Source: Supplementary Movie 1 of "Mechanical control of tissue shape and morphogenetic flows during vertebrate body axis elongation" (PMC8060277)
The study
The authors simulate the posterior end of the extending vertebrate body axis as a continuum material, and compare the simulations with cell movements and tissue shape measured in living zebrafish embryos.

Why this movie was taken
It is cited where cells are tracked in 3D by following their nuclei. Embryos at the 8-10 somite stage, with no perturbation mentioned, were mounted for a dorsal view of the tailbud and imaged by confocal at 25 °C: stacks with 2 µm steps, every 2 min for 2 h. Nuclei carry a histone label (h2afva:GFP transgene or injected H2B-RFP mRNA; which one here is not stated). In the matching figure nuclei are gray, detected nuclei are blue spots, and tracks are coloured by mean speed; the movie probably uses the same scheme. The file opens with a title card and ends with credits. Its panel layout, views and scale are not stated.

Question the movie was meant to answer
How do cells move in the posterior tissues during axis elongation, and do their speed and direction differ between regions?

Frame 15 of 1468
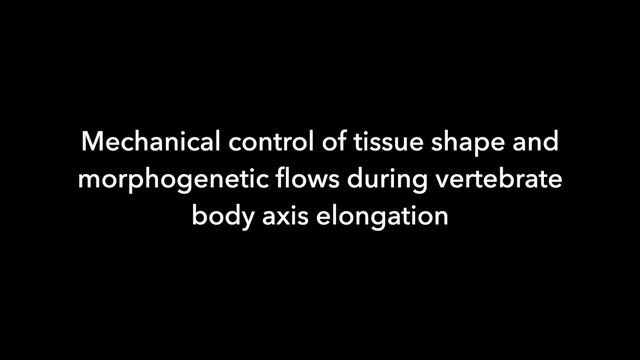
The zebrafish tailbud, at the posterior end of the body axis, lengthens the embryo by moving and rearranging cells. From other work, dorsal tissue streams posteriorly and supplies material for the ventral tissues (PMC11845790), where mesodermal progenitors join the presomitic mesoderm (PSM) on either side of the notochord, which will later segment into somites. How much neuromesodermal cells add at this stage is less clear, because a tailbud pool of them contributes only at late somitogenesis (PMC6240315). Progenitors exchange neighbours readily, so the tissue behaves like a fluid. Toward the anterior PSM, extracellular spaces shrink, cells slow and the tissue becomes more solid-like (PMC12633790). That gradient, together with the supply of new cells, is thought to let the tail extend rather than swell sideways.

Histone-labelled nuclei stand in for cell positions here, at the 8-10 somite stage in presumably unperturbed embryos. Following each nucleus in 3D every 2 min should show whether the progenitor zones move faster, or in different directions, than the PSM. Nuclear tracks report displacement, not force or stiffness, and they mix a cell's own movement with being carried along by the elongating tissue.

The embryo is not yet in view: only the study's title is shown, so nothing can be said about its starting state, and the flows above remain expectations to test.

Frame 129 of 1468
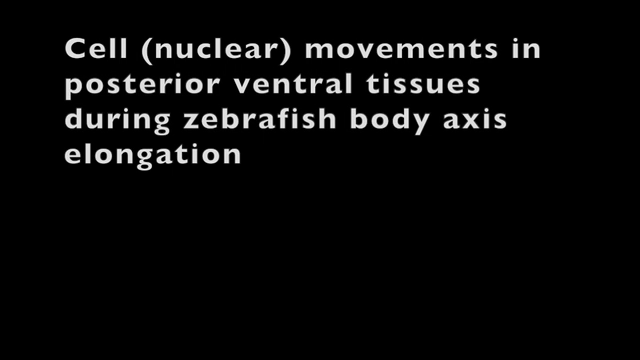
The embryo is still not in view, so no cell movement can be reported yet. The new caption does narrow the subject to nuclear movements in the posterior ventral tissues. That probably means the mesodermal progenitor zone and the PSM on either side of it, rather than the dorsal-medial stream described earlier.

This matters for reading the flow. From other work, dorsal cells descend into the ventral progenitor zone, so a map of the ventral tissue alone would gain cells from above as well as by division. Those arrivals could push neighbours posteriorly and out toward the two PSM strips, a flow without any need for each cell to migrate in a set direction. If so, nuclei in the progenitor zone should move fast and in mixed directions, while those farther anterior in the PSM should move more slowly relative to their neighbours. That is a prediction, not yet an observation.

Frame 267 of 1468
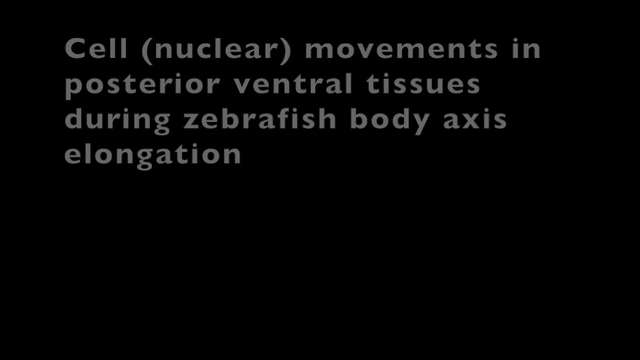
The tailbud is still not in view, because only the fading caption is shown. This interval therefore says nothing about cell movement, and the prediction of fast, mixed motion in the progenitor zone and slower rearrangement in the PSM remains untested.

When the nuclei appear, speed alone will not settle it. From other work, tailbud cells move on the order of a micrometre per minute, so a nucleus should shift by less than its own diameter between 2-min stacks and be followable. But a cell jostling among its neighbours and a cell carried steadily along by the tissue could have the same mean speed. Tangled tracks with little net displacement would point to fluid-like mixing, whereas parallel tracks among neighbours would point to collective flow.

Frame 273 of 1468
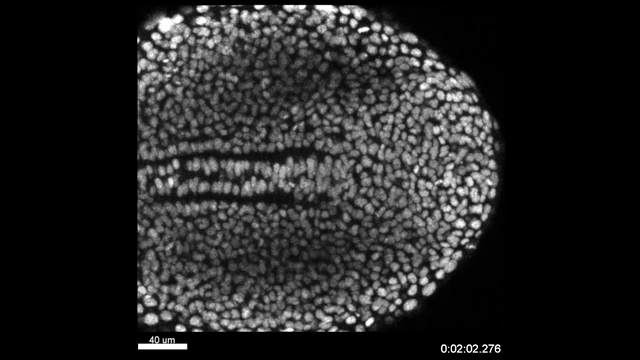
The tailbud is now in view, already divided into the tissues that will extend the axis. The notochord runs along the midline, its nuclei mostly in two files and elongated across the axis. That fits cells flattening and intercalating mediolaterally, which in other work narrows and lengthens the rod. Nucleus-free gaps separate it from an orderly row on each side, probably adaxial cells, with the broad PSM lateral to them.

Posteriorly these gaps fade and the notochord merges into densely packed, variously oriented nuclei of the progenitor zone, so the tissue boundary is probably still being built there. The few compact, very bright bars are probably condensed mitotic chromosomes, suggesting that division adds some cells locally.

The dimmer PSM may simply lie deeper, and dark space between nuclei includes cytoplasm, so neither shows tissue density or fluidity. The clock reads about 2 min; with a single time point, cell motion remains untested.

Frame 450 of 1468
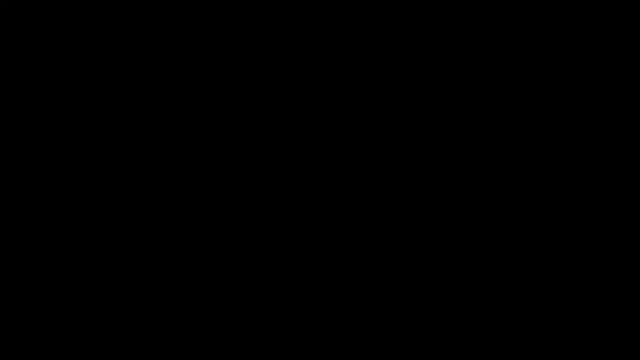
The notochord moves tailward as a rod and slides past the PSM. Between about 2 min and 2 h, nuclei near its posterior end advance together, at about 0.5 µm/min at first and under 0.2 µm/min late, and the flanking gaps lengthen with them by roughly 45-50 µm. PSM nuclei at the same level gain only about 5-13 µm. Notochord nuclei nearer the trunk advance less, about 16 µm, so the rod also stretches, as cell intercalation would produce. Because nuclei and gaps travel together smoothly, a change of optical depth is unlikely to explain the advance, and progenitors joining the rod are not needed for it and are not seen.

Behind the rod, progenitors on average also move posteriorly, then part to the two sides, and cells along the lateral tailbud travel back toward the trunk. The flow turns around each side of the axis while the tissue outline advances only a few micrometres, so the progenitor territory shortens. The field edge hides growth at the very tip.

Progenitor nuclei stay variously oriented, and mitotic-looking bars in different places suggest continuing division. The PSM stays broad and unsegmented. The final blackout ends the view and is no tissue change.

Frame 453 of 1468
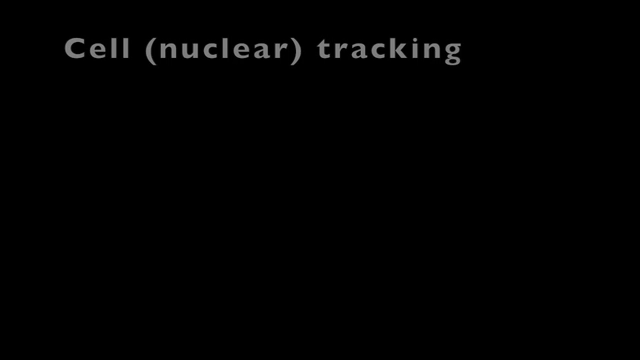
The tailbud is out of view, so this interval shows no new cell behaviour; only a caption announces that nuclei will now be tracked as stand-ins for cells.

The raw nuclei already showed that cells within the notochord files move posteriorly together and spread apart along the axis. What tracking could still settle is whether progenitors also join the rod's end: their nuclei should then start in the disordered zone, slow relative to their new neighbours and fall into the two files. Because positions are followed in 3D, cells descending or rising through the tailbud, which a single optical section loses, could also be followed. Dividing cells are a likely weak point, since condensing chromosomes and separating daughters can break a track or make it jump.

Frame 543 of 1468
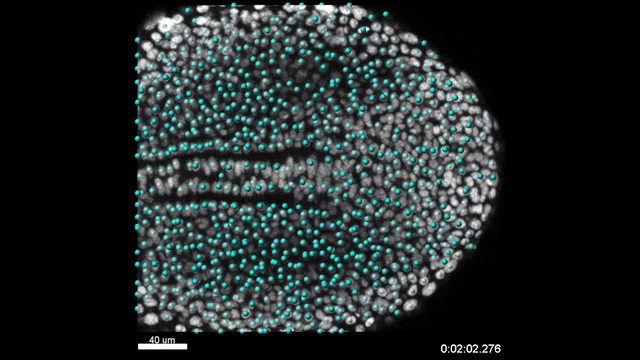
The embryo is back at its starting state, about 2 min on the clock, so no development has occurred beyond the earlier view: the notochord's two nuclear files again end where the disordered progenitor zone begins. What is new is that detected nuclei now carry spots, which turn cells into points that can be followed.

The spots densely cover the PSM on both sides and the probably adaxial rows. They continue through the progenitor zone but more thinly, at about two thirds of the PSM's coverage and under half near the tail tip, so the start of the paths by which progenitors might enter the PSM is less well sampled than their destination. Many notochord nuclei lack a spot, probably because flattened, stacked cells bring their nuclei too close to separate. That weakens my hoped-for test of progenitors joining the rod. The larger, rounder nuclei along the outer margin, probably surface ectoderm, are also sparsely marked.

Spots from several depths seem to be overlaid, so their crowding does not measure cell density, and a single time point adds nothing on speed or direction.

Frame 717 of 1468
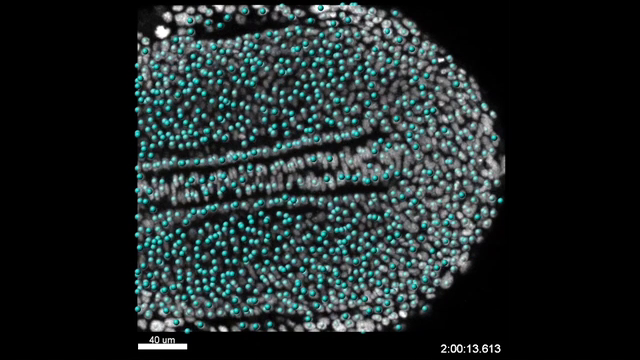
The notochord lengthens toward the tail tip through most of the two hours, but at a falling rate. Its flanking gaps gain about 18-23 µm by 40 min, reach some 45-50 µm by 1 h 42 min, and hardly extend after that. Anterior notochord nuclei become thinner, closely stacked plates, and the two files increasingly interleave, as expected if cells keep flattening and intercalating.

The PSM is also becoming better bounded on both of its flanks. During the second hour dark gaps open between its lateral edge and the outer, probably ectodermal, layer, most clearly anteriorly, and narrower gaps open between the PSM and the probably adaxial row beside the notochord. Matrix or fluid may be separating these tissues. I see no clear somite boundary.

Spots cover the PSM densely throughout and show the same contrast as the bare nuclei: the rod advances while PSM cells beside it hold nearly still. No paths are drawn yet. The notochord also tilts, its posterior end shifting to one side; in the last 40 min the anterior PSM on both sides shifts with the anterior rod, so embryo drift contributes, though bending is not excluded.

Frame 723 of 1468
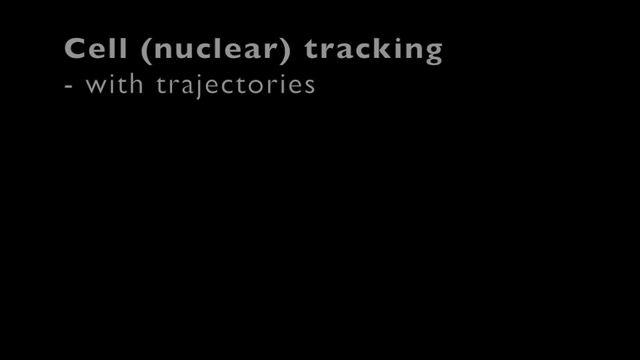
The tailbud is out of view, so this interval shows no new cell behaviour; the caption only announces that the tracked nuclei will next be shown with their paths.

Those paths can address a problem left by the last view, the notochord's tilt. If the whole embryo drifted or rotated, PSM, notochord and surface nuclei should share one smooth displacement field. If the axis bent or tissues slid past each other, tracks should change direction or length across the notochord-PSM gap, or across the gap opening beside the outer layer. Shared motion also has to be discounted before comparing regions, because it adds to the apparent speed of every cell. Left and right PSM offer an internal check: a real posterior-to-anterior drop in cell motion should appear on both sides of the midline. As paths grow behind the moving spots, they should also reveal direction.

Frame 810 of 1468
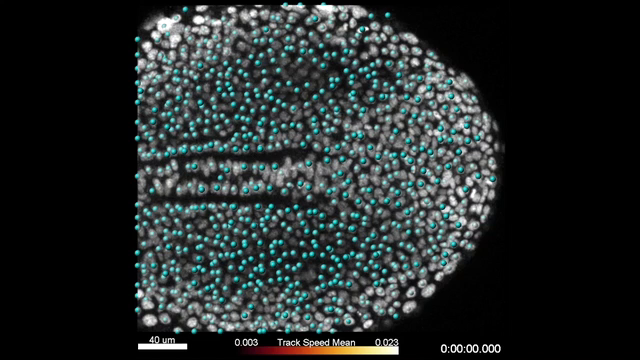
The embryo is again at its starting state, with the clock at zero, so the tissue shows no new development: the two-file notochord still ends at the disordered progenitor zone, and no paths have built up yet. What is new is a speed scale, which says that mean track speeds are displayed over a roughly eightfold range, 0.003 to 0.023. The unit is not given. If it is µm/s, cells move about 0.2 to 1.4 µm/min, consistent with the roughly 0.3 to 0.8 µm/min that nuclei moved in the earlier views. Even the fastest would average under 3 µm between stacks, less than a nuclear diameter, so most should be followable.

That spread suggests that cells differ in motility or in how far the tissue carries them. Mean speed probably counts every step along the path, so a progenitor jostling in place could rank as high as a cell carried steadily posteriorly; path shape and direction must separate them.

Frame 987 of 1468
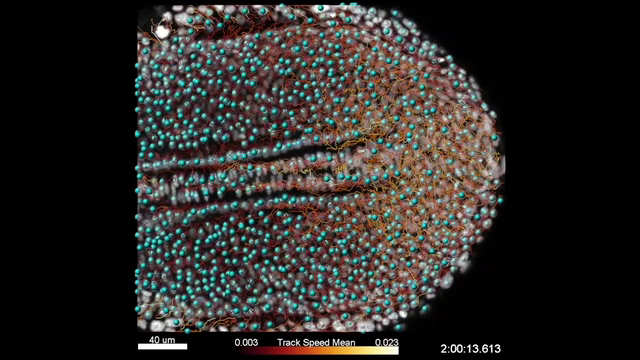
The progenitor zone behaves as the most mobile tissue, and cell motion falls off toward the anterior PSM. The fastest mean speeds gather around and behind the notochord's end, whereas anterior PSM nuclei are mostly near the slow end of the scale, on both sides of the midline.

Progenitors mix while they flow. Neighbouring nuclei there change their relative position by about 7 µm in 20 min, roughly a nuclear diameter, against about 3 µm in the anterior PSM, as expected if neighbours exchange places in a fluid-like tissue. Yet the average motion is ordered: behind the rod cells move posteriorly at about 0.2-0.3 µm/min, on either side they turn outward, and along the lateral tailbud they move back toward the trunk. Overlaid depths make the paths look more tangled than they are.

Posterior notochord nuclei leave axially aligned paths pointing tailward, faster than those of PSM beside them. Uniform drift or simple tilting would not produce that difference, so the rod extends and slides past the PSM. Progenitor entry into it remains unresolved. Some anterior-lateral surface cells are also fast, and surface-level nuclei there initially move toward the midline on both sides, so speed is not simply graded along the axis.

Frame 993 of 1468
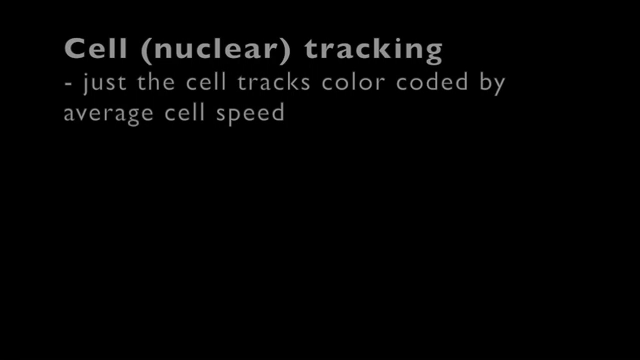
The tailbud is out of view, so this interval shows no new cell behaviour; the caption announces the tracks alone, coded by average cell speed.

Without nuclei and spots covering them, path shapes should be easier to compare between tissues. If progenitors feed the PSM, some paths should lead out of the tangled zone into the PSM on each side and straighten or slow there. The outward and trunkward turn of the flow on both sides makes such a route possible but does not show that cells complete it. Posterior notochord tracks could likewise reveal whether progenitors enter the rod in addition to the existing cells sliding along, although its sparse detection remains a limit.

Each track probably carries a single whole-track average, so the speed code cannot show whether a cell speeds up or slows down over time. Mislinked neighbours among crowded progenitors could also inflate their speed.

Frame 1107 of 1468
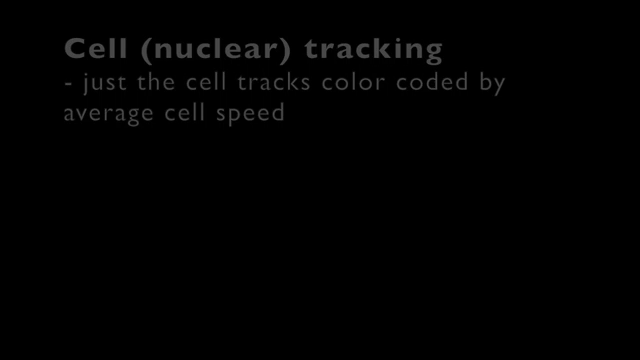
The tailbud is still out of view, and only the fading caption is shown, so this interval adds no evidence about cell behaviour. The higher mean speeds around the progenitor zone and slower anterior PSM, with a tailward midline flow that turns outward, remain the latest finding.

The speed gradient alone would not establish fluid-like progenitors. Speeds are probably measured relative to the microscope, and in a lengthening axis whose anterior part is held, posterior cells would be carried faster even if no cell changed neighbours. Two things argue against passive stretching as the whole explanation: progenitor neighbours shift past one another by about a nuclear diameter in 20 min, and the flow reverses along the sides of the tailbud, whereas stretching should leave smooth, nearly parallel tracks whose length grows gradually toward the tail. When the tracks appear alone, neighbouring paths that cross or diverge within the progenitor zone would fit local mixing, if they lie at similar depth.

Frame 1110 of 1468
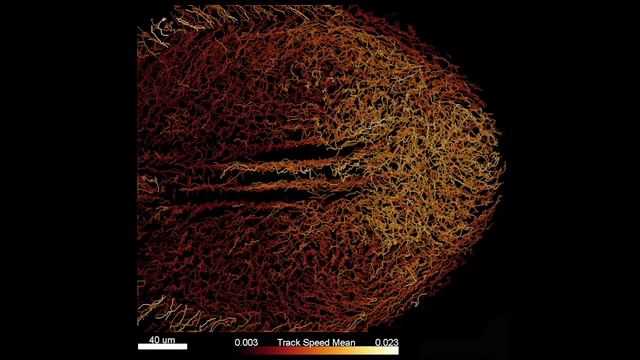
The progenitor cells appear to be rearranging locally as well as being carried by the growing tail. With nuclei and spots removed, their individual paths bend and cross in many directions, with mean speeds around the middle to upper part of the scale. That disorder hides the average flow seen while the tracks were building, tailward at the midline and outward on both sides, because finished paths carry no direction. At the same axial level, cells along the tail's outer margin are slower. That weakens the passive-stretching alternative, which would carry cells at one level at similar speeds, although a surface layer slipping over the progenitors could also differ.

Fast paths spread from the progenitor zone into the posterior PSM on both sides and give way gradually to slower, still wiggly paths anteriorly. The gradient is in space: no cell is seen slowing down as it matures, and the smallest wiggles may partly be error in locating a nucleus. Posterior notochord and flanking rows show axially aligned paths, the notochord's being the faster, while anterior-lateral surface cells leave faster, roughly parallel ones, suggesting coordinated movement.

Overlapping depths limit any reading of neighbour exchange from these paths, and the entry of progenitors into PSM or notochord remains unproven.

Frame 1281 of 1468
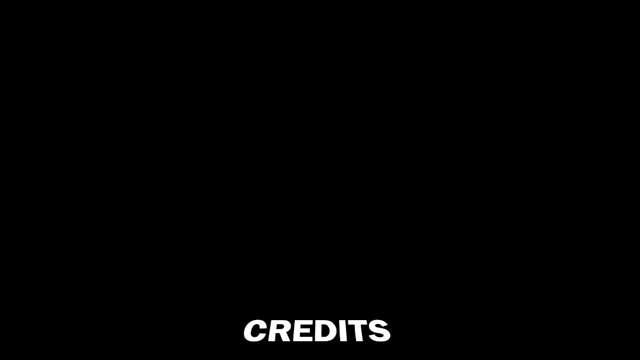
The tailbud shows no new behaviour here: the finished paths stay fixed until the credits replace them, so they summarise the 2 h rather than show further movement. Within that summary, cells move fastest and with least alignment in the progenitor zone, slow toward the anterior PSM on both sides, and follow the axis in the posterior notochord and its flanking rows.

This still map answers the question for speed and path shape. Direction has to come from the earlier moving nuclei, where the notochord and the progenitors behind it travelled tailward and lateral cells turned outward and back toward the trunk. If the scale is in µm/s, the slowest anterior PSM cells move only about 0.4 µm between stacks, close to plausible errors in locating a nucleus, so their apparent jostling is uncertain.

Probably, then, a mobile, turning progenitor pool supplies a less mobile PSM, but no cell was followed through that transfer.

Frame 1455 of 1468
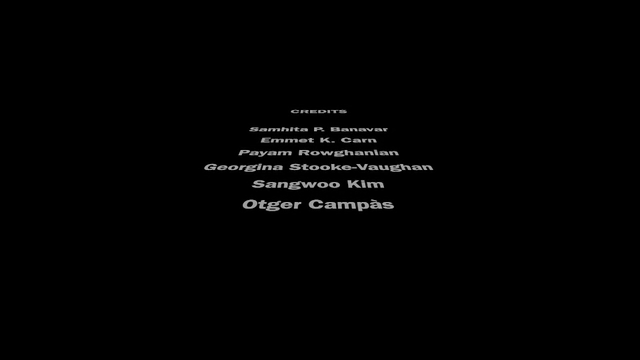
The tailbud is out of view, and only the credits run, so this interval adds nothing about cell behaviour, and the closing picture stands: fast, mixing progenitors that on average flow tailward and then part to the two sides, slower cells toward the anterior PSM, and a notochord sliding tailward between them.

What drives that pattern remains open. The movie presents what appears to be one unperturbed embryo, and its tracks describe motion, not force. A fluid-to-solid transition from progenitor zone to PSM, known from other work (PMC11845790), would fit the drop in speed and in neighbour movement, but jamming may not be all of it: in mutants, PSM cells freed from crowding were still no faster than progenitors at higher packing, pointing to a decline in speed with differentiation itself (PMC12633790). Firmer attachment to neighbouring tissue could contribute too. Telling these apart would need stiffness or stress measurements, or a perturbation such as altered cell adhesion or actomyosin tension, together with 3D tracks from which shared tissue motion has been removed.

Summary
The zebrafish tailbud appears to lengthen the axis by pairing a mobile, mixing progenitor zone with slower, more ordered tissues anteriorly, while the notochord slides tailward between them. Over 2 h the notochord's flanking gaps extend about 45-50 µm, 18-23 µm of it in the first 40 min and almost none after 1 h 42 min. Nuclei already in the rod move with them, at about 0.5 µm/min early and under 0.2 µm/min late, so the advance is mostly movement and stretching of existing tissue; PSM nuclei at the same level gain only 5-13 µm. Anterior notochord nuclei thin into stacked, interleaving plates, consistent with intercalation. During the second hour gaps open on both flanks of the PSM, against the outer, probably ectodermal, layer and against the probably adaxial row. No clear somite boundary appears.

Behind the rod, cells on average move tailward, part to the two sides, and return toward the trunk along the lateral tailbud. From other work, dorsal tissue supplies the ventral tissues, and the progenitor zone is fluid while the PSM is solid-like (PMC11845790); neither the supply nor the stiffness was measured here.

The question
Yes, both speed and direction differ between regions. Mean track speeds are highest around and behind the notochord's end and fall toward the anterior PSM on both sides (frames 810-987 with nuclei, 1110-1258 tracks alone). Raw nuclei (273-448) give direction: posterior notochord and midline progenitors go tailward, lateral progenitors outward, and lateral tailbud cells trunkward, while the PSM beside the notochord moves little net. The paper's second movie shows a measured velocity field and streamlines with the same pattern, two opposed turns flanking the notochord, as also reported for wild-type embryos (PMC11845790). Progenitors also mix: neighbours shift relative to each other by about 7 µm in 20 min, against 3 µm in the anterior PSM. These sizes come from one optical section in one embryo, with some shared drift not removed. Whether individual progenitors enter the PSM or notochord is unresolved.

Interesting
1. Posterior notochord nuclei move tailward faster than the adjacent PSM, and the rod stretches. It may push on the progenitors and help split their flow. The sliding is fairly sure; the pushing is a guess, and in mutants without a notochord dorsal tissues still elongate normally (PMC11845790). Test: photoconvert notochord and PSM patches at one level, then ablate the notochord locally and measure progenitor flow.

2. Gaps open on both the lateral and medial flanks of the PSM in the second hour. Matrix or fluid may be separating the tissues and letting them slip. The gaps are fairly sure, their cause unsure; a depth change could mimic them. Test: stain fibronectin and laminin, fill extracellular space with dextran, and re-slice in 3D.

3. Some anterior-lateral surface cells leave fast, roughly parallel paths, and nuclei there move toward the midline on both sides in the first 40 min, while outer cells beside the progenitors are slow. The skin may move collectively and independently of the mesoderm. This is low to moderate confidence, because few nuclei are followed and drift or mislinking could contribute. Test: track a skin-specific nuclear reporter after drift correction.

